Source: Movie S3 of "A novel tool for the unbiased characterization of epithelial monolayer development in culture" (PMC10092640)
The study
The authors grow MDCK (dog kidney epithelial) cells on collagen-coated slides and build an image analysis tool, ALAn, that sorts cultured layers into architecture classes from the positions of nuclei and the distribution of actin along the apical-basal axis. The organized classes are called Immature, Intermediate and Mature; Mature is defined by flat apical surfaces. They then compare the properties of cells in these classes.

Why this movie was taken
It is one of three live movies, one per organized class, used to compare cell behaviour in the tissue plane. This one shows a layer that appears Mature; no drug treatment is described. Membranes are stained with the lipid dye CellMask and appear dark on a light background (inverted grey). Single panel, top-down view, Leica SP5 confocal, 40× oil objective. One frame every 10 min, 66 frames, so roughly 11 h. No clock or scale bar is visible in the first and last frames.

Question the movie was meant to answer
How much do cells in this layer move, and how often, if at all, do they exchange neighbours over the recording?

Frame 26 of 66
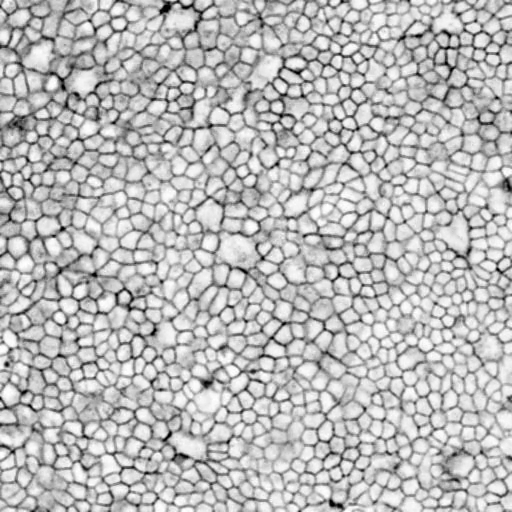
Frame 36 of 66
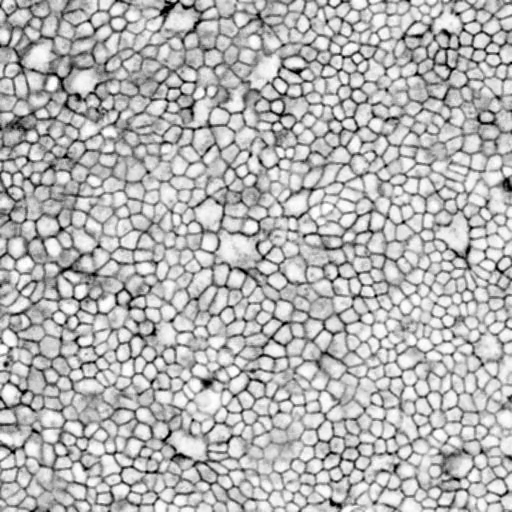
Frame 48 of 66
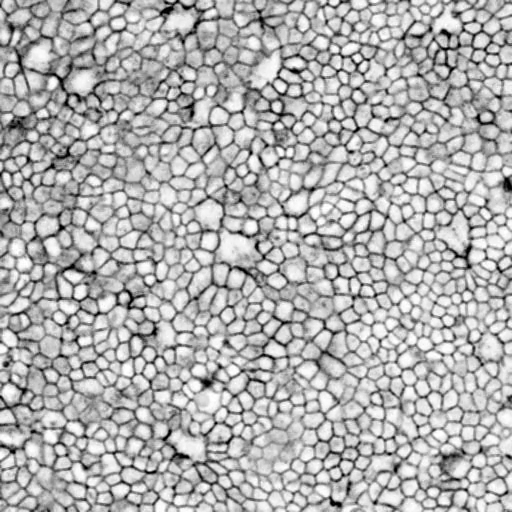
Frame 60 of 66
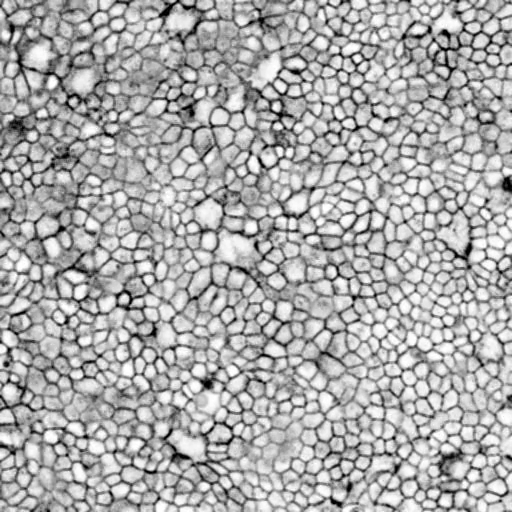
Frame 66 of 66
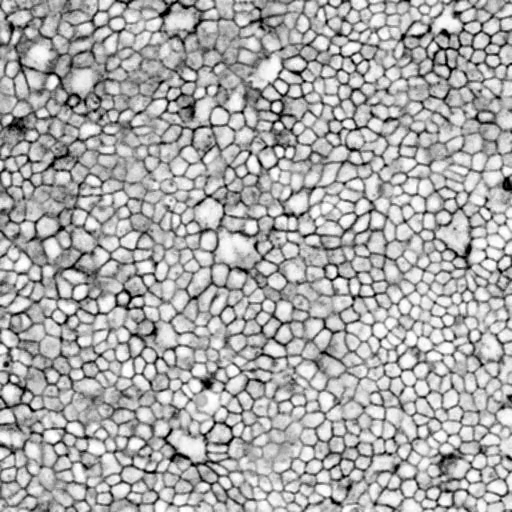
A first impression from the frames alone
The mother cell looks round and clear for over an hour before it divides. From about frame 49 to 58 this cell stays compact and unusually clear, with neighbours' borders meeting its rim; by frame 60 two stacked daughters replace it. If the clear round state is mitotic, rounding lasted about 90 min or more. As I understand it, unperturbed MDCK mitosis is usually shorter, so crowding, poor rounding room, light or membrane dye may be delaying anaphase. The cell could instead have been a bulging G2 cell with a clear apex. The notes record the division but not this long prelude.

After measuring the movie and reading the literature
A round cell waits over an hour before dividing
In a crowded sheet of dyed kidney cells, one cell became round and clear and stayed so for about 80 to 100 minutes before it split in two; 7 of 14 other divisions or division-like events, in this movie and a less crowded one, looked similar by eye, but whether this is abnormally slow, and why, could not be tested.

What could not be tested comes first. The movie has no DNA or envelope marker, there is no unstained or low-light control, and I found no MDCK baseline timed from the same landmark. Whether mitosis is delayed here, and why, is therefore open.

The observation itself holds. In the Mature layer a flattened clear cell becomes a diffuse disc at frames 45-48, gains a sharp circular rim at 49, is very clear from 51 to 58, furrows at 59 and is two daughters at 60. Circularity climbs from 0.84-0.88 to 0.93-0.96 and aspect ratio falls to 1.02-1.08. Drift is under 0.7 px with no intensity step. At 10 min per frame the clear phase lasts 70-80 min and the sharply round phase 90-100 min.

Some measurements go against reading this as long mitosis. The cell was already fairly clear before it rounded. Shape rounding precedes full clearing by six frames, so part of the prelude may be G2 or prophase. Between 6% and 23% of random spots stay round for 8 frames. Unconfined HeLa in one paper take up to 140-150 min.

The other divisions help with cause more than with length. A furrow detector that ranked this cell first found four more divisions here and about ten events in the less dense Intermediate layer. By eye, 8 of 15 events, including the target, show a round phase of about 8-13 frames: 3 of 5 Mature, 5 of 10 Intermediate. Automatic measures agree on a bounded duration in only 3 of 15, and one Intermediate cell never rounded. The similarity across densities does not favour crowding, and the target achieved a nearly perfect circle. Two of ten Intermediate mothers split into three, none of five Mature ones, so some Intermediate mitoses are abnormal.

The parts of the paper read use these movies for autocorrelation and neighbour exchange, not division timing. Light can lengthen mitosis, but earlier and later Intermediate divisions look alike, and CellMask-labelled MCF-10A cells divide regularly. Neither light nor dye is established.

The nearest opened paper shows MDCK cells rounding against confinement. What is left is a round-phase length in one cell, with seven similar events by eye: a new case of a known kind and a reason to time mitosis with a DNA reporter at two light doses.

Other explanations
1. The round clear look starts before mitotic entry (late G2/prophase or a bulging apex) and mitosis is of normal length. About 40%. For: shape rounds at f45, six frames before full clearing; the cell was clear before rounding; round shape occurs in 6-23% of random spots. Against: the clear, sharp-rimmed stage alone is 8 frames. Not excluded.

2. Crowding or poor rounding room specifically delays anaphase. About 8%. For: dense layer; confinement delays mitosis in HeLa. Against: the target reaches circularity 0.96, and judged round phases are similar in the less dense Intermediate layer (5 of 10 events), where outlines are larger (371-549 px against 289-332 px).

3. Wrong time base. About 5%. The target's furrow takes one frame, as expected near 10 min/frame; the Fig. 4B label would lengthen times.

4. Focus or display artefact. Under 2%. No drift or intensity step, and the event ends in a septum and two daughters.

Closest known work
Nearest opened: PMC4696517 (passages): MDCK cells round against epithelial confinement or escape it. Same cell line and process; no rounding-to-division time in the passages read. Left as new: only the length of the visible round phase in one CellMask-stained Mature-layer cell, with 7 similar events judged by eye.

PMC10620154 (opened): light prolongs mitosis, about 20 to 29 min in RPE1, more so later in imaging. Same kind of cause; different cells, blue light, true NEBD timing, smaller effect.

PMC3382600 (opened): confined HeLa show delayed mitosis and three-daughter divisions; unconfined control finishes within 140-150 min. Same signs; vertical confinement of a cancer line.

PMC10729819 (opened): CellMask and Hoechst in MCF-10A; polarised cells divide regularly, low-density cells are delayed. Same dye; trend opposite to crowding.

PMC11744050 (opened): MDCK mitotic rounding; no durations in the passages read.

PMC4568679: not in the open collection.

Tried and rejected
- Automatic run-length of roundness as the duration: 0 to 30 frames by outline, 0 to 22 by ring. The two disagree badly for several events (S3 ev3 13 vs 0; S2 ev0 9 vs 1; S2 ev5 2 vs 14; S3 ev4 8 vs 22) and agree on a bounded value in only 3 of 15. By-eye onsets are used for the rest and were not blind.
- Ring measure: fails specificity in S3 (22% of random spots pass).
- First crops of the three-way divisions had x and y swapped; discarded and redone.
- Immature movie: the top 16 detector hits are debris, edges and cells that do not divide.
- Crowding as the specific cause: not favoured, given S2.
- S2 ev7 may be a dying or extruding cell and is not relied on; S2 ev8 was round almost from the start of the movie.

